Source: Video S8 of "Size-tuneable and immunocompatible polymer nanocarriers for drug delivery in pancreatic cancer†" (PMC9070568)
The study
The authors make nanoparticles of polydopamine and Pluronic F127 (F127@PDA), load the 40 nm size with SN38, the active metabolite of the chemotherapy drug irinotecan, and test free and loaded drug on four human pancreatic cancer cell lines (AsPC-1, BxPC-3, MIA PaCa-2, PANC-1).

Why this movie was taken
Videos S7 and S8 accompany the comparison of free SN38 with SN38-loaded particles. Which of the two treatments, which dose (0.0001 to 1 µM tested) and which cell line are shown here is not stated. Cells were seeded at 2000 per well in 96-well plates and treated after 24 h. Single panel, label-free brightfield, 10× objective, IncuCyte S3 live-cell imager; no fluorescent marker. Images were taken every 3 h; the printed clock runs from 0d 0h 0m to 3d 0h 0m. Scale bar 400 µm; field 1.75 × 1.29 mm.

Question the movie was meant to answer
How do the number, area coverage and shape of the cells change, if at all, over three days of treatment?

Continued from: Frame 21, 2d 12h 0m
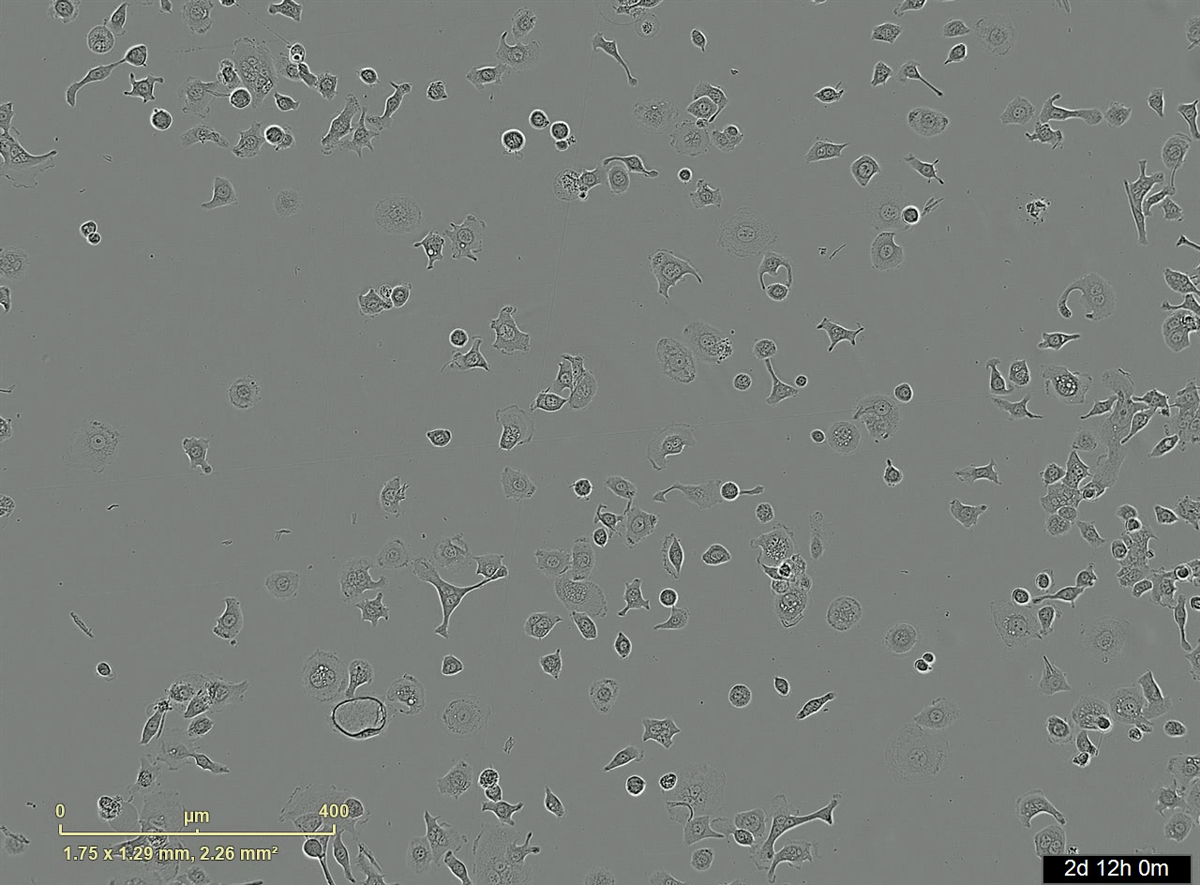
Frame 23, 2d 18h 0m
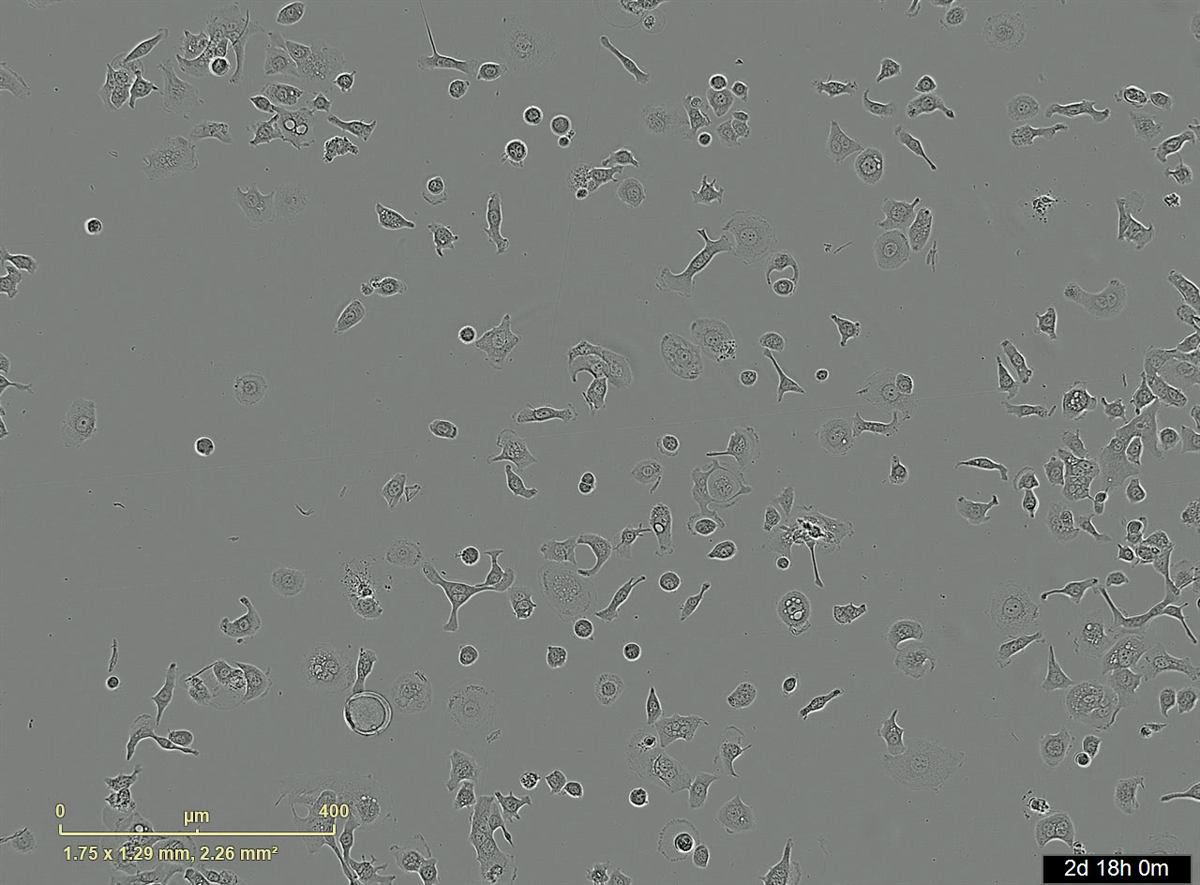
The population still shows no net growth, while at least one more cell has probably died. Beside the branched giant at lower left of centre, the cell that had kept two nuclei since its failed division at 1d 9h to 1d 12h had broken into dark granules by 2d 15h, next to an intact neighbour, and these are now scattered, as in apoptosis. A failed cytokinesis followed by death about two days after dosing fits delayed killing of damaged cells, but DNA damage is not reported here. Right of centre, a stack of vacuolated cells now includes a dark, beaded knot within a broad sheet that extends a new long process; a dying cell lying on, or being engulfed by, a living one is likely.

Vacuolation moves in both directions. The cell just below that stack now holds several large, bright compartments, probably through fusion or swelling. The flattened cell left of the right-hand cluster enlarged its vacuoles by 2d 15h, then appears to have largely lost them by 2d 18h, so some cells probably recover fluid or endosomal control.

At lower right, one of the suspected daughters had re-spread by 2d 15h with a dense body still lying on it, and by 2d 18h only one flat cell remains. The second body was lost, engulfed or fused back, so no lasting gain in number is shown. The lower-left cavity has become nearly circular with a double rim, as a tense vacuole inside a stretched, thin cell would.

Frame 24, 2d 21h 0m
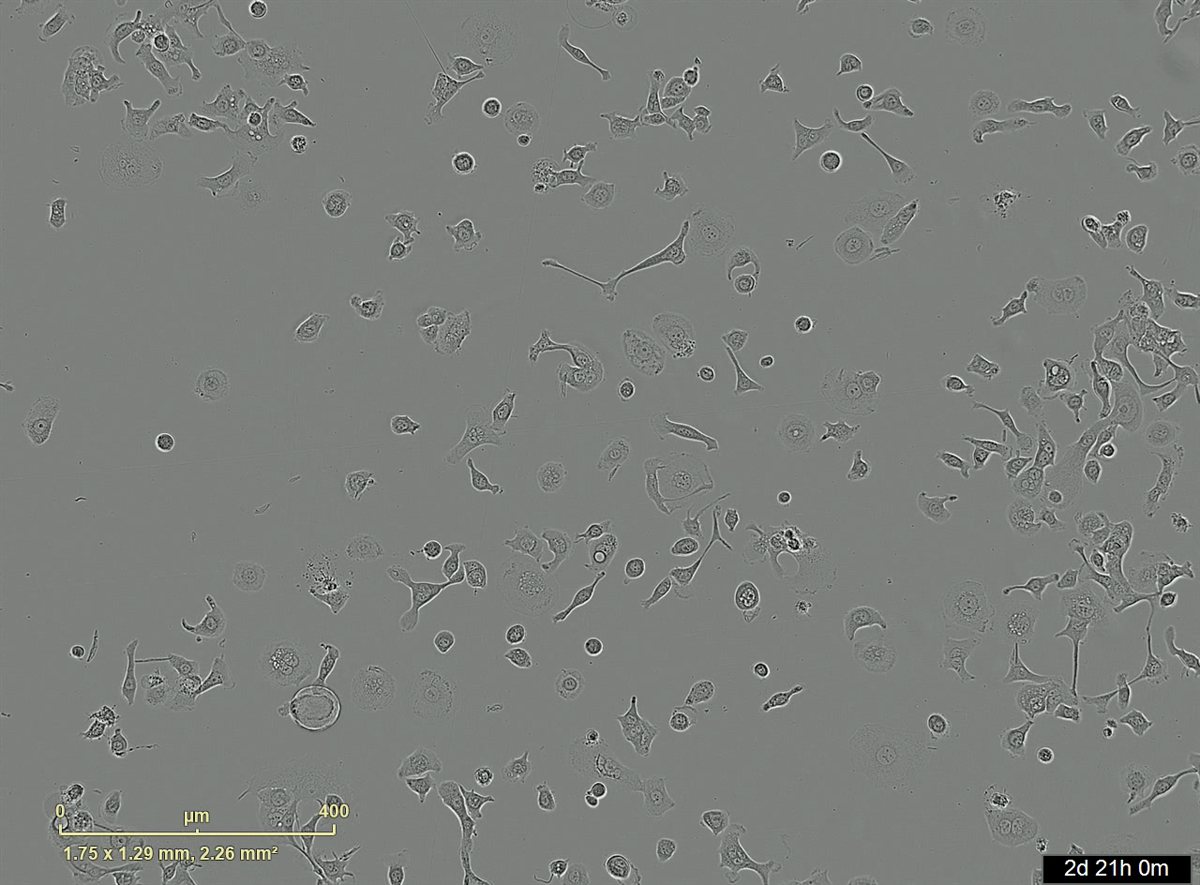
The population still shows no clear growth or collapse, and near three days its survivors can still reorganise their actin and adhesions within 3 h. In the upper right, a compact, angular cell has flattened into a thin sheet between two neighbours, so late area gain can be spreading rather than growth. Nearby, a flattened, vacuolated cell has rounded up with a bright rim, which could mean mitosis, loss of adhesion or early death. Above the centre, an elongated cell has stretched to about 260 µm along a sharply kinked path, probably pulling against an adhesion at the bend.

The broad sheet holding the beaded knot has withdrawn its long process, so that protrusion was temporary; the knot remains, and engulfment is still unproven. In the right-hand cluster, one vacuolated cell now has a larger clear cavity, consistent with vacuole fusion. The granular remnants at lower left of centre persist beside an intact cell, supporting death there.

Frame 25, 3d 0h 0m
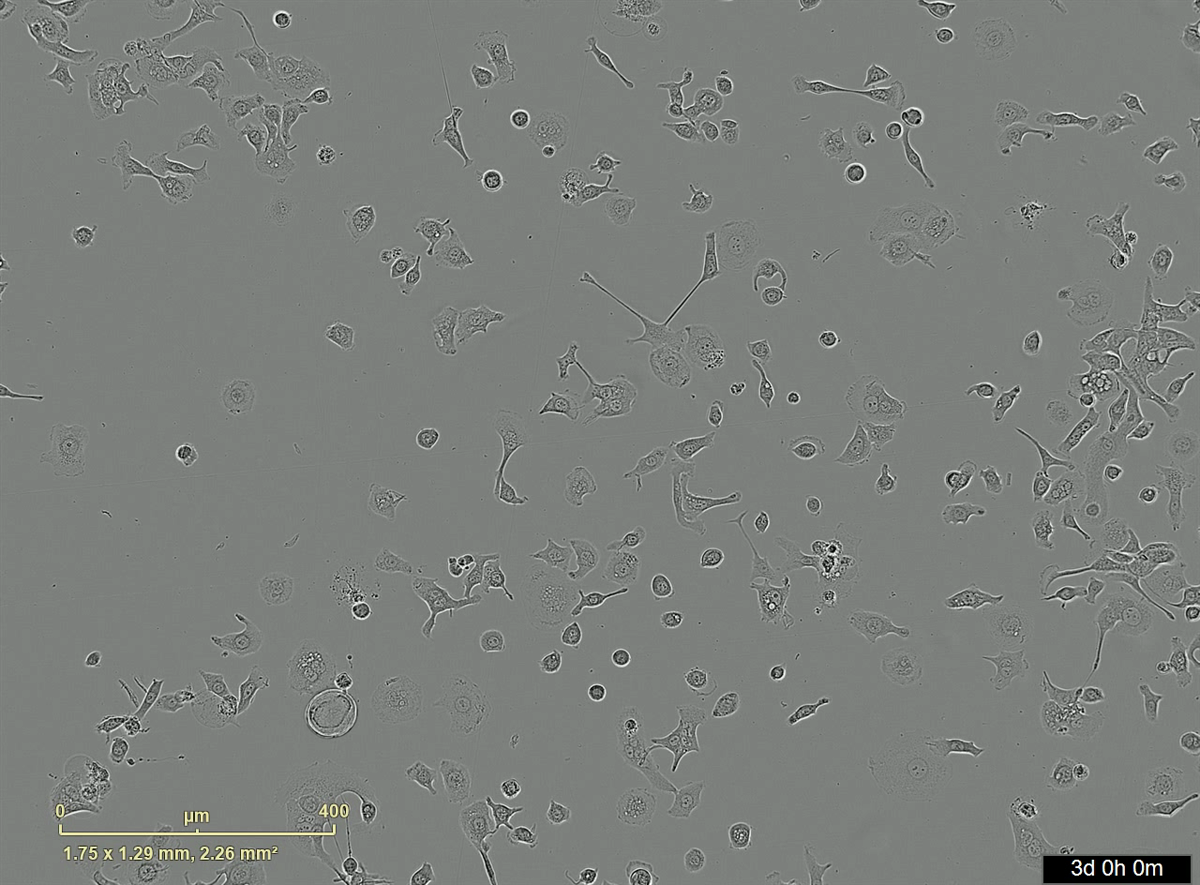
By three days the population ends still sparse, without clear net growth or collapse. Cell cover has roughly doubled from about 13% to 24%, but most of that came before about 1d 18h and numbers stay near two hundred, so larger, flatter cells account for much of it. Another well from the same paper, with similar cells, went from about 15% to 40% cover and nearly doubled its detected cells over the same time, so proliferation here is probably restrained. S/G2 arrest with scattered death would fit SN38, but the treatments of both wells are unlabelled, so the movie cannot prove this or tell free drug from particles.

Survivors keep their cytoskeleton working. The kinked cell above the centre has spread a broad sheet at its bend, supporting strong adhesion there. A compact round cell beside the very thin giant at lower right has become a single spindle, so its rounding did not clearly lead to division.

Vacuolation continues. In the right-hand cluster, the cell with one large cavity now appears to hold a rosette of bright compartments, so my fusion reading is weakened. A group below it has gained crowded vesicles. The knot right of centre has opened into several round bodies over its sheet, consistent with apoptotic fragments; engulfment remains unproven.

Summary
These pancreatic cancer cells stay adherent, contractile and motile for three days without clearly expanding or collapsing as a population. At 0 h about two hundred mostly compact cells are present, with a few giants already among them; at least one giant probably crawls several hundred micrometres within 9 h. Many survivors then flatten: by 1d 3h, and more so by 1d 21h, broad cells with thin cytoplasm and clear nuclei are common. Single cells still reverse this, contracting and re-spreading within hours, so actomyosin and adhesion turnover keep working.

Division is sparse and often abnormal. Two far-left cells stay rounded for at least 6 h before dividing by 1d 18h. Another cell cleaves at 1d 9h, settles into one outline with two nuclei by 1d 12h, and breaks into granules by 2d 15h. Death stays sporadic: the central cells that blebbed at 21 h leave beaded remnants by 1d 3h, and an upper-right cell fragments by 2d 12h. A few vacuolated cells are present at 0 h, and vacuoles become more conspicuous from about 1d 15h to 3d. In colorectal cancer cells, SN38 causes arrest with doubled DNA content followed by apoptosis in one line, and polyploid survivors in another [PMC4381604]. That would fit this picture, but arrest was not measured here.

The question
The movie answers this partly. Comparing 0d 0h with 3d 0h, cell number stays near two hundred, though field shift, migration and overlap would hide a modest change. Area coverage rises from about 13% to 24%, mostly before 1d 18h, chiefly because cells spread or enlarge. Shape changes most clearly: compact cells give way to broad, elongated, branched and vacuolated ones (1d 21h, 2d 9h, 3d 0h). Proliferation is probably restrained, since another well from the same paper with similar-looking cells rises from about 15% to 40% coverage and nearly doubles its detected cells. Neither well is labelled with cell line, dose or treatment, so the difference cannot be assigned to SN38 or used to compare free drug with particles.

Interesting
1. Vacuoles enlarge, divide and sometimes disappear in attached cells. In one broad cell a single cavity swells to about 70 µm (1d 18h to 3d 0h), pressing the nucleus to its rim while the cell stays attached. A giant at 0 h already holds a similar cavity, so drug is not the only possible cause. Disturbed endosomes, macropinocytosis or particle uptake could explain it. Dextran uptake, LAMP1 staining, empty-particle and untreated controls would test this.

2. Central apoptotic-looking remnants shrink to a compact granular cluster that from 2d 0h to 3d 0h stays within the outline of a nucleated cell. Tumour cells may be clearing their dead, as cancer cells are known to do [PMC6695441]. I am moderately confident of engulfment, but overlap remains possible. Labelling dying cells with a pH-sensitive dye and imaging in confocal would decide it.

3. Large cells have at least two sources here: giants already present at 0 h, and a cell that became binucleate after an apparent failed cytokinesis (1d 9h to 1d 12h). Whether SN38 causes such failures is a guess. Tracking cells with a FUCCI reporter and a DNA dye, with and without drug, would separate pre-existing giants, failed divisions and arrested, growing cells.

